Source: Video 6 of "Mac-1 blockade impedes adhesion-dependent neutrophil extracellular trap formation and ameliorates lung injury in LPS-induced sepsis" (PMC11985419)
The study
The authors isolate neutrophils from human blood, let them attach to endothelial cells or to glass coated with the adhesion protein ICAM-1, and test whether adhesion receptors affect the release of neutrophil extracellular traps (NETs, extracellular DNA carrying neutrophil proteins) under sepsis-like stimuli.

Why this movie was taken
It is one of a set with different stimuli, with or without antibody. Here neutrophils were pretreated with CBRM1/5, an antibody that blocks the integrin Mac-1, on an ICAM-1-coated surface, and exposed to the bacterial product LPS for 4 h at 37°C. Single panel: fluorescence appears over a bright-field-like view of the cells. Hoechst 33342 (blue) labels nuclei; Sytox green (green), which does not cross intact membranes, labels extracellular DNA. Companion movies were taken every 5 min for 4 h; the same is likely here but not stated. No clock is seen. Scale bar 50 µm.

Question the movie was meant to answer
What do antibody-treated neutrophils do during LPS exposure, and does extracellular DNA signal change, and if so when, where and in how many cells?

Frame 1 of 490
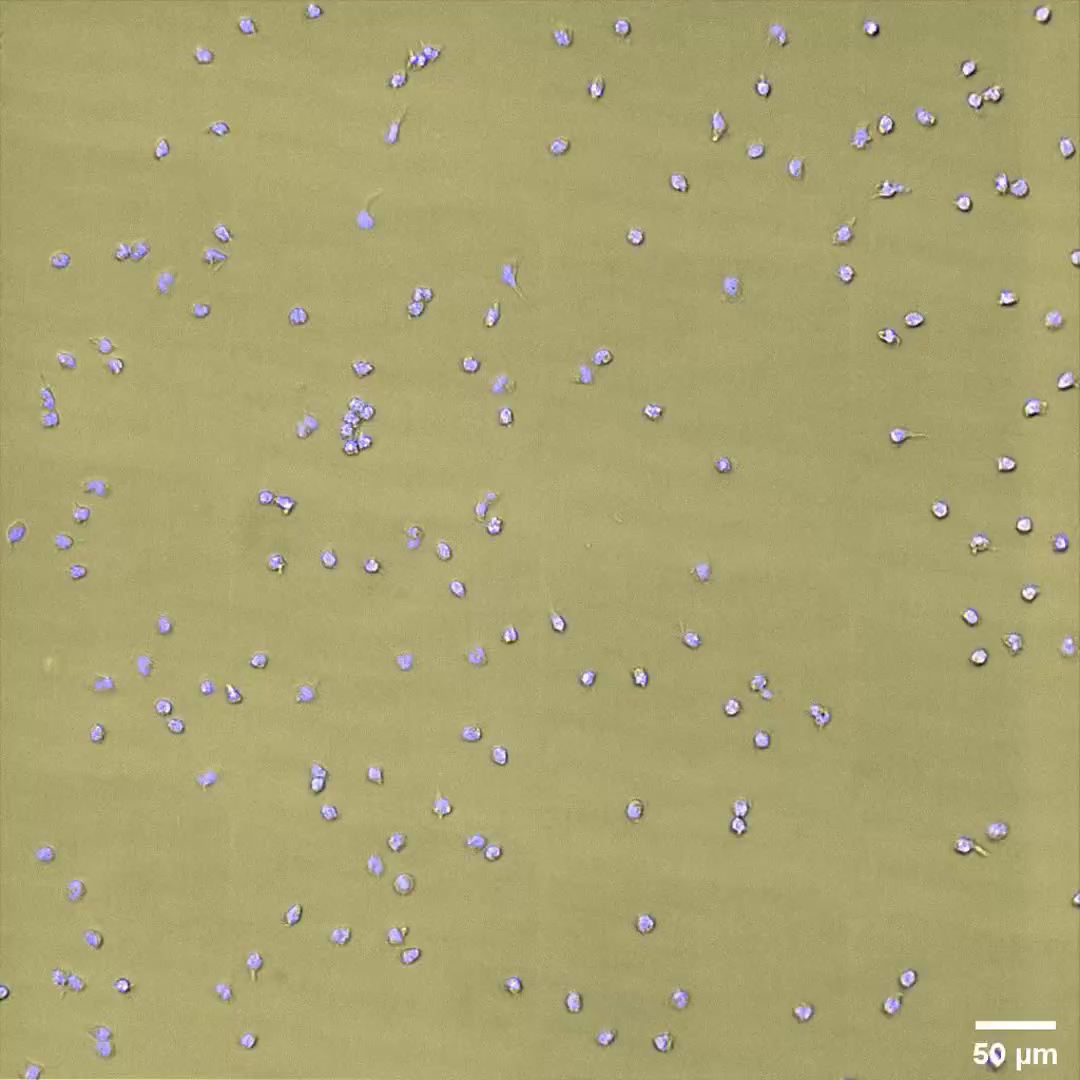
The system is a sparse layer of human neutrophils on ICAM-1, the ligand that endothelium presents to their β2 integrins, LFA-1 and Mac-1. From other work, LPS acts through TLR4 to prime neutrophils and push Mac-1 toward its active shape. Integrin signalling then reinforces spreading and, under some stimuli, helps trigger NET release, in which chromatin decondenses, the nuclear envelope breaks down and DNA escapes through the plasma membrane. CBRM1/5 binds an epitope exposed on activated Mac-1, so the experiment asks what the cells do when that receptor is blocked but LFA-1 should remain free to hold ICAM-1.

At the start, the neutrophils look intact. Hoechst marks compact nuclei in well over a hundred cells, and no clear Sytox signal appears, so there is little sign of extracellular DNA or leaky membranes. Most cells are small and rounded, but some are already polarized, trailing thin tails that are probably uropods or retraction fibres, and a few look flatter and spread. This suggests that some cells are adherent and motile despite the antibody, perhaps through LFA-1, though a still frame cannot prove movement. Most cells stand alone, with a few pairs and one tight cluster. Later Sytox signal could mean NETs or simple membrane rupture, so its shape will matter.

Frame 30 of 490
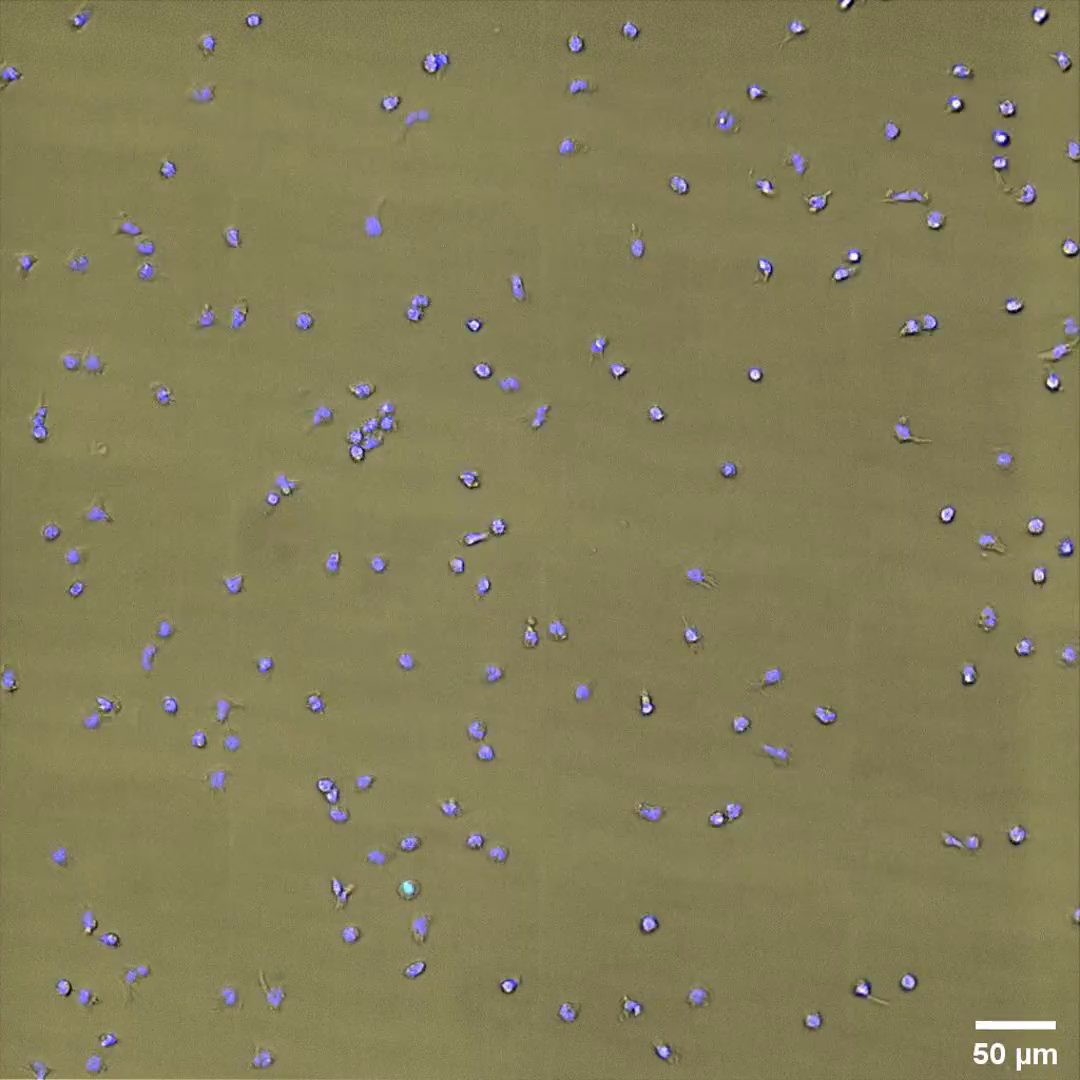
The neutrophils are crawling and reshaping on ICAM-1, which strengthens the earlier hint that adhesion and motility survive Mac-1 blockade. Many have shifted by a cell length or more relative to stationary neighbours, several now have longer tails or branched protrusions, and the tight cluster has loosened into a string. LFA-1 probably supplies much of the grip, although incomplete Mac-1 blockade could also explain it. Some cells remain round and still, so the response is uneven.

One neutrophil has become Sytox-positive, weakly by a likely 5 min and about twice as brightly by 10 min. It was already rounded with a pale rim, and stayed put as neighbours moved. Its signal is compact, about 8 µm across, and overlaps Hoechst, so its membrane has probably become leaky and admitted dye to the nucleus; no spread DNA is visible. That is probably early for LPS-driven NET release, so handling damage or ordinary cell death is more likely.

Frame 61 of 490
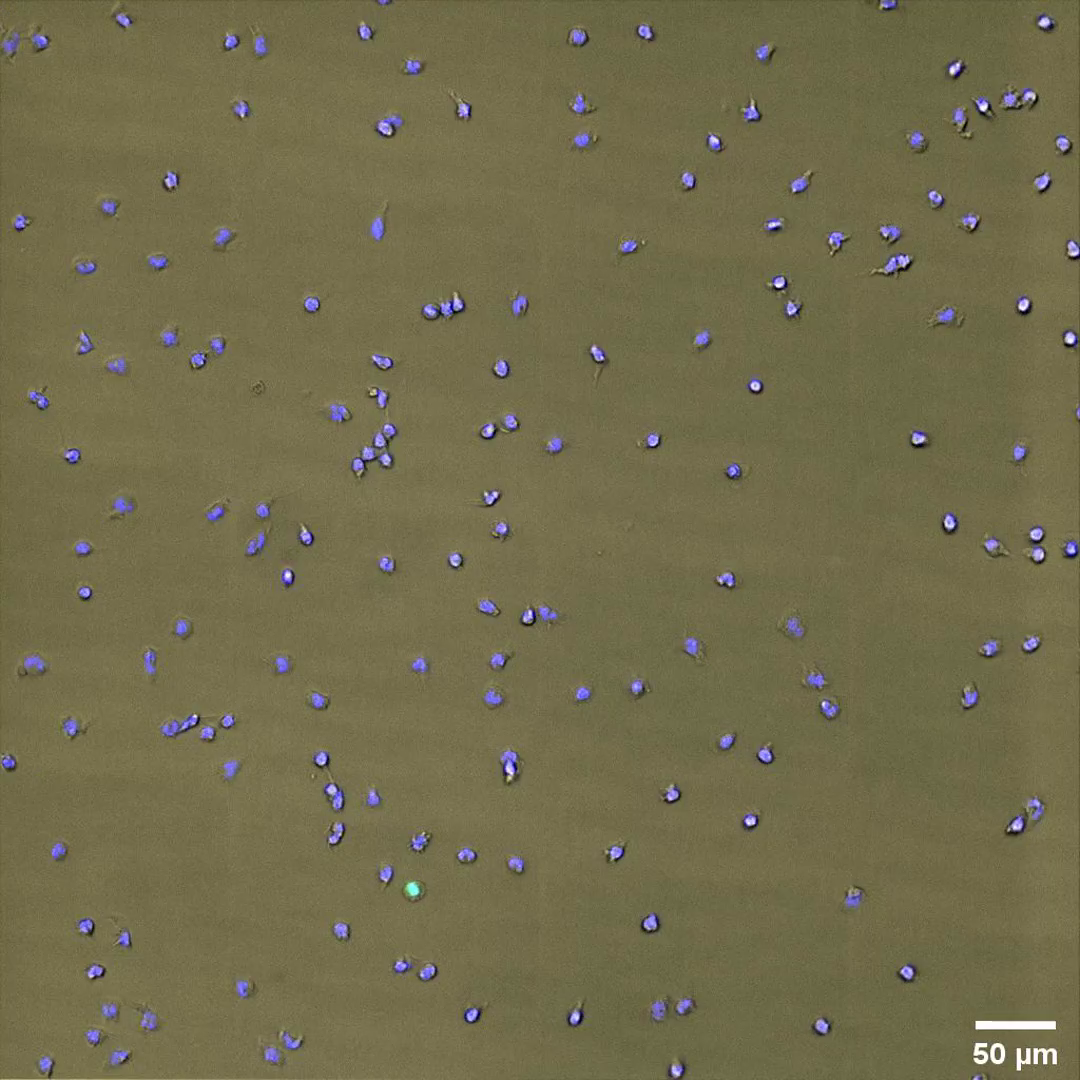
The neutrophils are still in a motile, intact phase: most keep crawling and changing shape while their Hoechst-marked nuclei stay compact and Sytox-negative. Neighbours repeatedly meet and separate, and the former cluster has opened further, with a thin strand linking an upper member to the rest. Similar threads trail other cells; they carry no Sytox signal, so they are probably membrane tails stretched by slow rear detachment rather than DNA. Some round cells, and one long-tailed cell, barely move, so motility remains uneven.

Sytox remains confined to the same neutrophil. Its nucleus has taken on a stronger Sytox signal relative to Hoechst but stays small within a pale, round cell body, and no DNA spreads outward. That persistence supports a dead, permeable cell over an expanding NET, though DNA release could still follow. If imaging was every 5 min, about 30 min have passed, too soon to credit Mac-1 blockade with preventing NETs, because LPS-driven release often takes hours in other work.

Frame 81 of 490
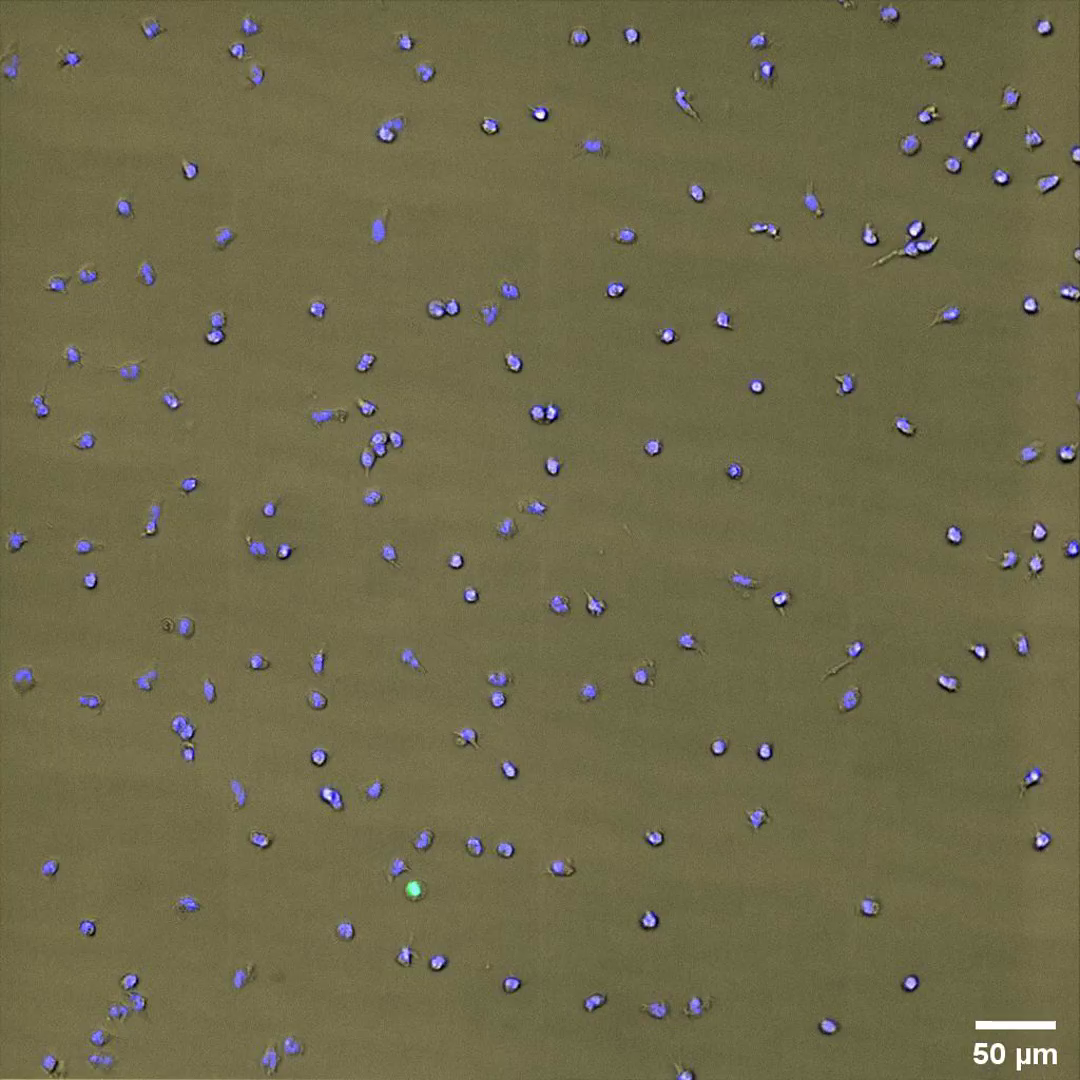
The neutrophils remain motile and intact, so LPS has not yet driven visible DNA release in this field. At a likely 5 min per image, about 40 min have now passed. Many cells moved a cell length or more between successive updates, at least about 2 µm/min, showing that they still form and break adhesions.

Detachment at the rear looks like the slower step in some cells. A neutrophil in the upper right group has drawn out a tail several times its body width, and another farther down now trails a similar one, probably because the uropod stays stuck as the front advances. The thread linking the central cluster to its upper neighbour is gone while both cell bodies remain Sytox-negative, supporting a membrane tether over DNA.

The single Sytox-positive cell stays put, its nucleus slightly rounder but still confined within the pale body. Its chromatin may be swelling a little, but nothing has spread and no second cell has become permeable.

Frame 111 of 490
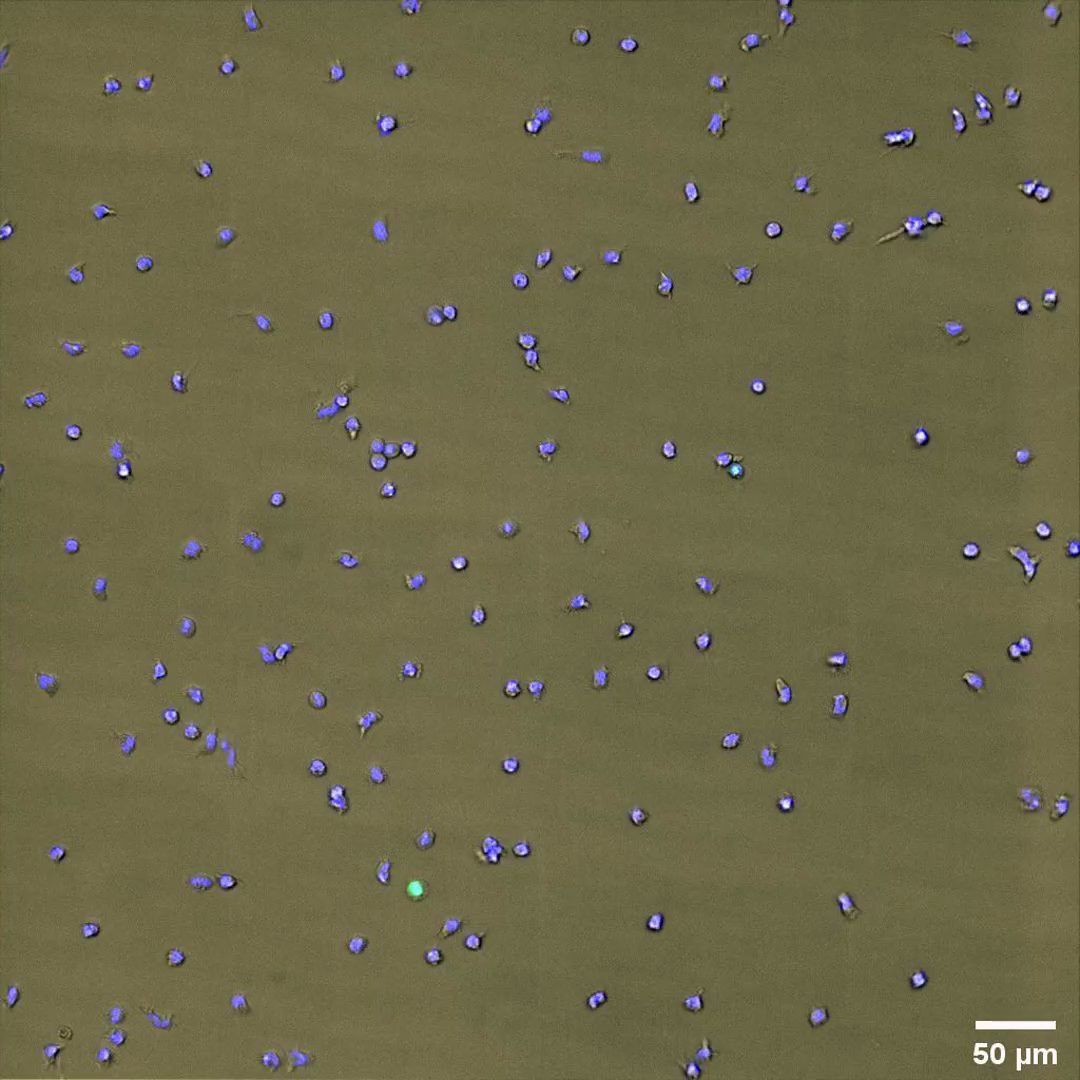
A second neutrophil has lost its membrane barrier, while nearly all the others stay Sytox-negative and most keep crawling. At a likely 5 min per image, it turned Sytox-positive at about 50 min. Like the first, it was already round and stayed in place beforehand, and its signal is confined to a small nucleus with no halo or strands. That fits dye entering a dying cell better than a released NET, although an early stage of NET formation cannot be excluded. A motile neighbour now touches it, having arrived after the signal appeared, so contact probably did not cause the leak; the neighbour may be responding to the dying cell or just passing.

The first Sytox-positive nucleus is still contained but has been widening, from about 8 µm in the first half hour to nearly 10 µm now. Its chromatin is probably relaxing slowly inside the dead cell body, without breaking out of it. Elsewhere neutrophils form brief new groupings, and the cell in the upper right group still has a long, Sytox-negative tail, suggesting persistent rear adhesion. Two permeable cells among well over a hundred cannot show whether Mac-1 blockade matters.

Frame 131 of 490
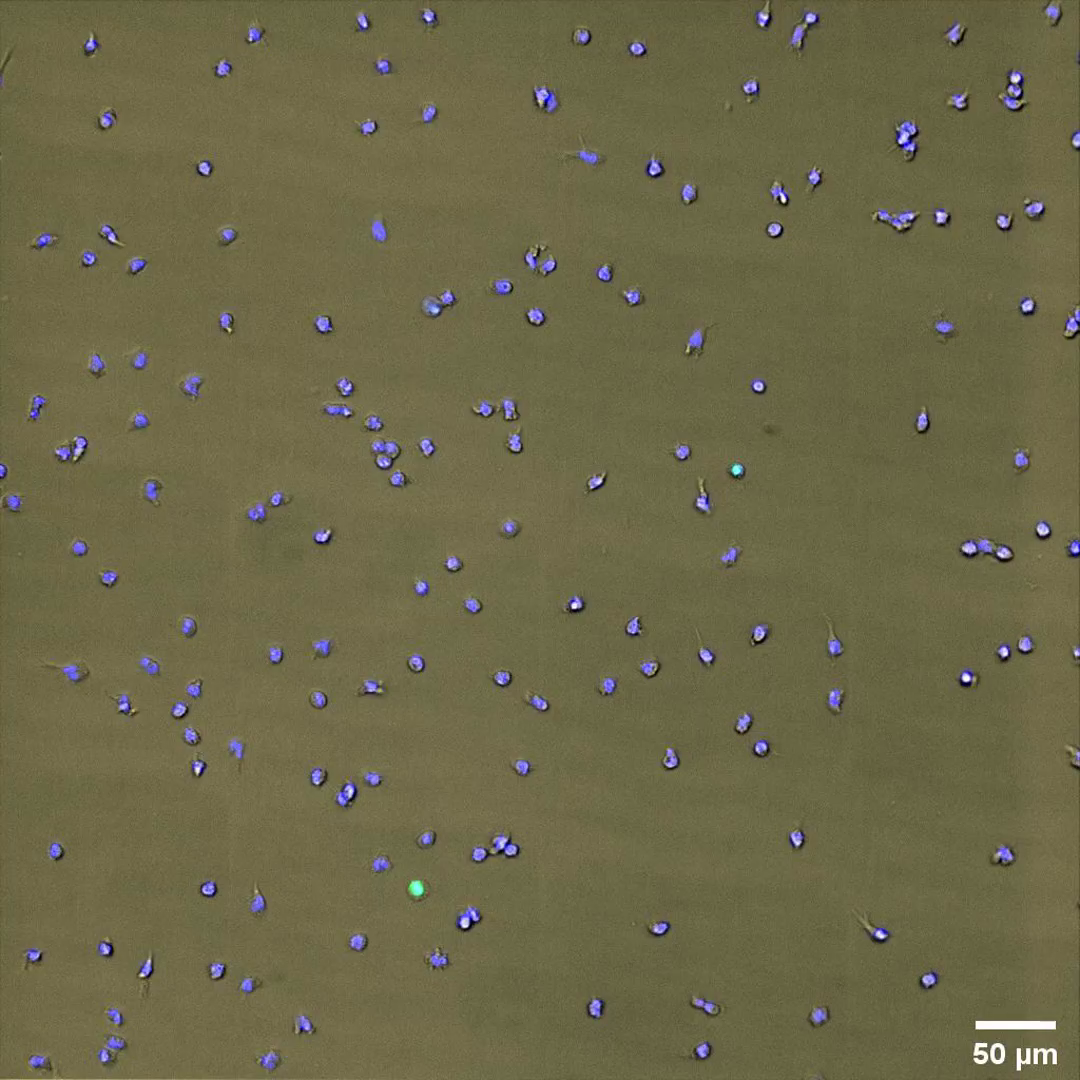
The neutrophils remain mostly intact and motile at a likely 65 min, and they keep renewing adhesions while LPS acts. The cell with the persistent tail in the upper right group has largely lost it: the tail first became shorter and more ragged, and now only stubby processes remain among a short row of cells. Its rear adhesion probably let go, so that anchorage was reversible. Several other cells have drawn out fresh Sytox-negative tails.

The neighbour touching the second Sytox-positive cell left within one likely 5 min update, favouring passing contact over engulfment or sustained recruitment. No swarm gathers around either dead cell, and groupings elsewhere keep breaking and reforming. Both Sytox-positive nuclei stay compact and fixed in place, without strands or halo, again fitting permeable corpses.

One rounded cell of an upper-central pair now has a broad, pale nucleus with a faint Sytox-like tint. This may be early chromatin swelling or membrane leakage, but it is too weak to count as a third permeable cell.

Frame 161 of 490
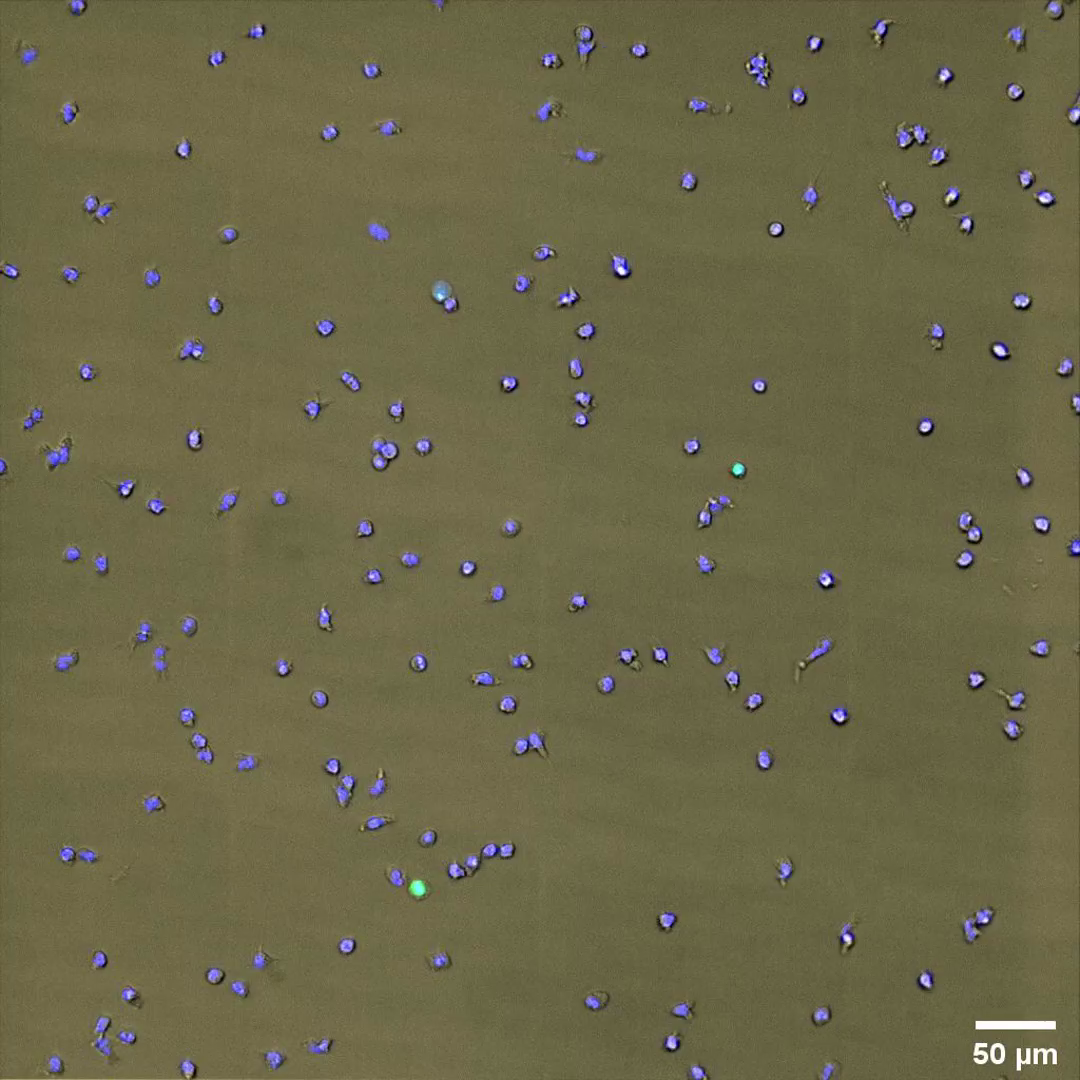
A third neutrophil now seems to be losing nuclear and membrane integrity, and it looks different from the first two. At a likely 80 min, the cell with the faint tint in the upper-central pair has a smooth, rounded, pale nuclear signal filling most of its body, with weaker Hoechst and a stronger but still dim Sytox-like tint. Chromatin has probably decondensed before or during a slow leak, which could be early NET formation or swelling in necrosis; no DNA extends beyond the cell. It shifted about 10 µm while its partner changed sides, so it may have been jostled, though residual crawling is possible.

The two earlier Sytox-positive cells remain compact and fixed. A crawling neighbour has come up beside the larger one without visible engulfment.

Most neutrophils still crawl, regroup and draw out Sytox-negative tails, while a tight trio and several round cells barely move. LPS exposure has therefore not produced a synchronous response, and Mac-1 blockade has not stopped motility.

